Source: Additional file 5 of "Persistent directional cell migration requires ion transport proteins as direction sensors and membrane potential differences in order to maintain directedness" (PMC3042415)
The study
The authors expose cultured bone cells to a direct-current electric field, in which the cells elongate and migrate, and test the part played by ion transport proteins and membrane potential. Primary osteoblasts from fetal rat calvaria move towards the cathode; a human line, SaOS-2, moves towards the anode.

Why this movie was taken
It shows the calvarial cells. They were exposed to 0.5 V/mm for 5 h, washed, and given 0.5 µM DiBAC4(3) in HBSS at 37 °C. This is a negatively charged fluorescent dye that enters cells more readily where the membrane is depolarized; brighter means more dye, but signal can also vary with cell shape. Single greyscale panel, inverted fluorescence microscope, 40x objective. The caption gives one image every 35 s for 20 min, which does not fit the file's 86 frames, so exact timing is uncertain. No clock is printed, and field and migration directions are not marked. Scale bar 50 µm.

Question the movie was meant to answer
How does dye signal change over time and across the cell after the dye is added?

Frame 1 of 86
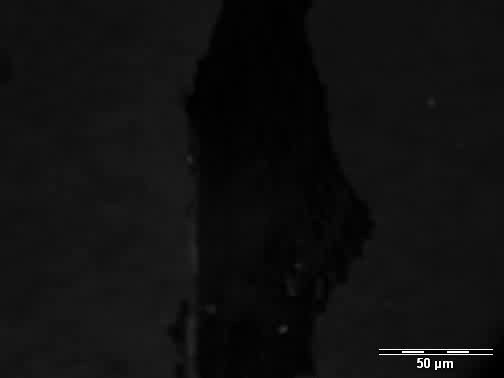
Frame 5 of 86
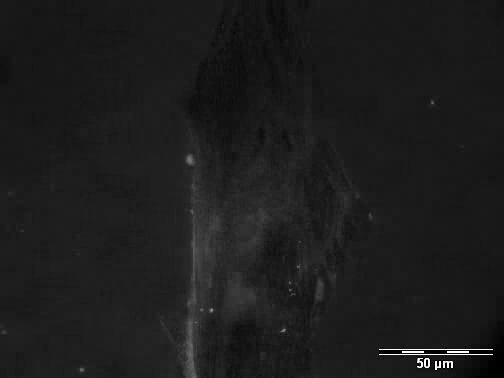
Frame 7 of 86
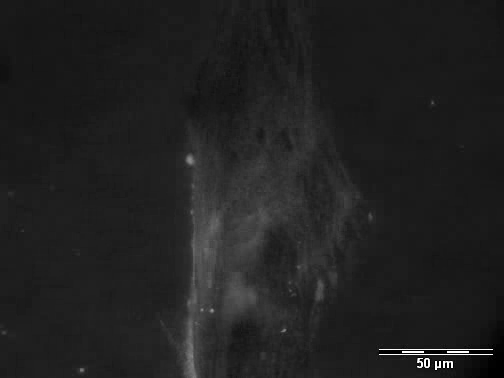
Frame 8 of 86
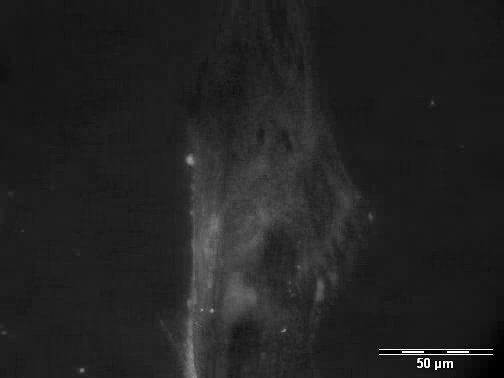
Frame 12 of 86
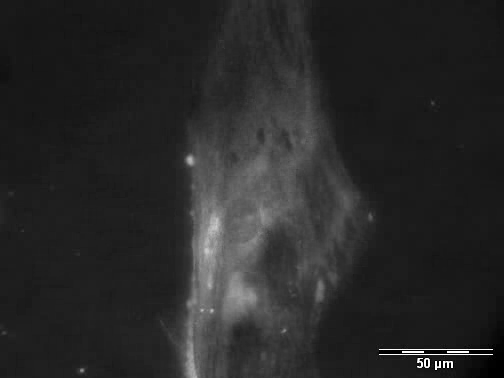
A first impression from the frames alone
Streak and patch differ in loading slope, which thickness alone may not explain. Seen: the streak and patch separate from the rest by frames 7-12 and climb without visible slowing until they saturate (notes: about three times the ragged-flank rate in frames 8-12). Established: if entry across the plasma membrane limits loading, a thicker cell has a higher final level and fills for longer, but its initial influx per projected area should match that of a thin region with similar membrane and driving force. Inference: a steeper slope from the start would need more folded or permeable membrane, sideways flow of dye into a binding-rich sink, a separate cell, or real depolarization. The thin regions were already slowing by frame 8, so the earliest frames are decisive.

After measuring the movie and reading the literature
Bright dye regions mostly just fill longer
In one bone cell taking up a voltage dye, the bright streak and patch start loading only about 1.3 to 1.5 times faster than the ragged edge, and the threefold gap seen later arises mainly because the ragged edge fills up and slows; why the bright regions hold more dye was not tested.

The deciding tests, a volume dye, a membrane stain, a zero-potential clamp and raw counts, do not exist for this movie. What follows separates what is seen in one cell from a cause that remains inferred.

The first reader asked whether the bright streak and patch load faster from the outset, which thickness alone should not produce, or merely fill for longer. The threefold difference is real at frames 8-12: 3.4 and 2.9 times the ragged flank. It is not there at the start. In frames 1-2 the ratios are 1.5 and 1.4, rising to 5.2 and 4.1 by frames 12-15. Of 252 saturating blocks, 251 show the ratio growing, with medians of 1.13 then 2.16. The change comes chiefly from the ragged flank slowing. Nucleus and perinuclear cytoplasm are the clearest case: they start within about 10% of the ragged flank, then fill with a time constant four to five times longer.

The authors' own figure is consistent. Figure 6A shows this cell, straight flank at the rear, with unclipped traces that rise together before separating. It is small, so equality of slopes is approximate. Their no-field calvarial traces also share a rise and then split.

I infer that entry per projected area is broadly similar and that capacity, through thickness or internal binding, sets how long filling lasts; about 70% likely to account for most of the difference in this cell. Several measurements count against a complete account. Streak and patch keep an initial excess of 1.5 and 1.3, so equal initial slopes are not found, and 90 of 252 blocks start above 1.25. The streak accelerates slightly. Thin regions differ almost twofold in influx at similar time constants. A mild display remap moves the excess between 1.2 and 2.

SaOS-2 cells, another line, agree in part. The rear/front ratio grows in 3 of 3 cells, and two fit a longer filling time at the rear. In the third, rear and front have the same fitted loss constant and differ in influx by 1.49, and its rear/mid-body ratio falls with time.

So the reader's numbers hold for frames 8-12, but the inference that special membrane, inflow or voltage is needed applies only to the early remainder. That remainder could be extra membrane at the steep flank, binding-dependent brightness, sideways flow, display non-linearity or depolarization; the movie cannot choose. The paper plots these curves and warns about morphology. The only addition here is comparing early with late slopes, a modest re-analysis.

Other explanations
These address the residual 1.3-1.5x, and shares are judgement.
1. Extra membrane per projected area (steep flank wall, folds). For: the first bright feature is a line on the straight flank, and frames 1-3 increment peaks there before the streak takes over. Against: the patch is interior. About 35% as main cause.
2. Dye binding with fluorescence gain, or sideways inflow. For: streak accelerates from 13.7 to about 15-16 after the medium levels. Against: from frame 5 the increment profile across the streak keeps its shape. About 25%.
3. Non-linear display. For: mild remapping gives 1.2 or 2. Against: at matched grey levels streak rises at 13-15 and increasing, nucleus at 7-9 flat or falling, so display alone does not make the acceleration. About 20%.
4. Regional depolarization, as the authors say. For: the residual is on their rear side; SaOS-2 rear starts at or above front in 3 of 3 cells. Against: slope does not separate voltage from area or binding; no-field calvarial traces also share a rise then split. About 15%, not excluded.
5. Separate overlying cell: no boundary seen in frames viewed. About 5%.
Uneven illumination (left background falls about 24% bottom to top, right even) could lower the upper lamella; it does not explain streak against ragged flank at similar heights.

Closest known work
Nearest: PMC3042415 (source, opened): same cell and dye; plots rear and front loading curves, reads them as depolarization with a morphology caveat. Left as new here: only the explicit comparison of initial slope with later slope and plateau, a re-analysis rather than a new phenomenon.
PMC4942067 (opened, passages): in pancreatic beta-cells, attributes slow equilibration of the cationic dye TMRM across the plasma membrane to small surface:volume ratio, and corrects for probe binding. Same principle; whole-cell, other dye.
PMC9916766 (opened, passages): review; anionic oxonols accumulate on depolarization, and full depolarization (gramicidin) serves as calibration, which is the missing control. No regional slopes in passages read.
PMC12955868 (opened, passages): electrotaxing breast cancer cells, another voltage dye; leading edge depolarized, trailing edge hyperpolarized, opposite in sign. No loading-slope test seen.
PMC2581599 (opened, one passage): human mesenchymal stem cells, DiSBAC2(3) changes converted to voltage over weeks of differentiation; not subcellular.

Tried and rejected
Saturation: rejected for the ratios up to frames 8-12, which precede clipping; the frames 12-15 window touches the first clipped streak pixels. Drift and region placement: shifting regions barely changes ratios. Slow mixing of dye: modelled, J ratios barely change. The jump at frames 80-81 lies outside the window, with no visible shift. Frame 1 silhouette as thickness map: not used, since black level and dye on the substrate are unknown. One exact common influx for every pixel: rejected. Strict proportionality of initial slope to plateau: rejected, exponent 0.46. "Same pattern in all SaOS-2 comparisons": rejected, since rear/mid-body goes the other way. Literature: 8 searches; 4 gave nothing relevant. My first version miscounted these and left out the rear/mid-body result.

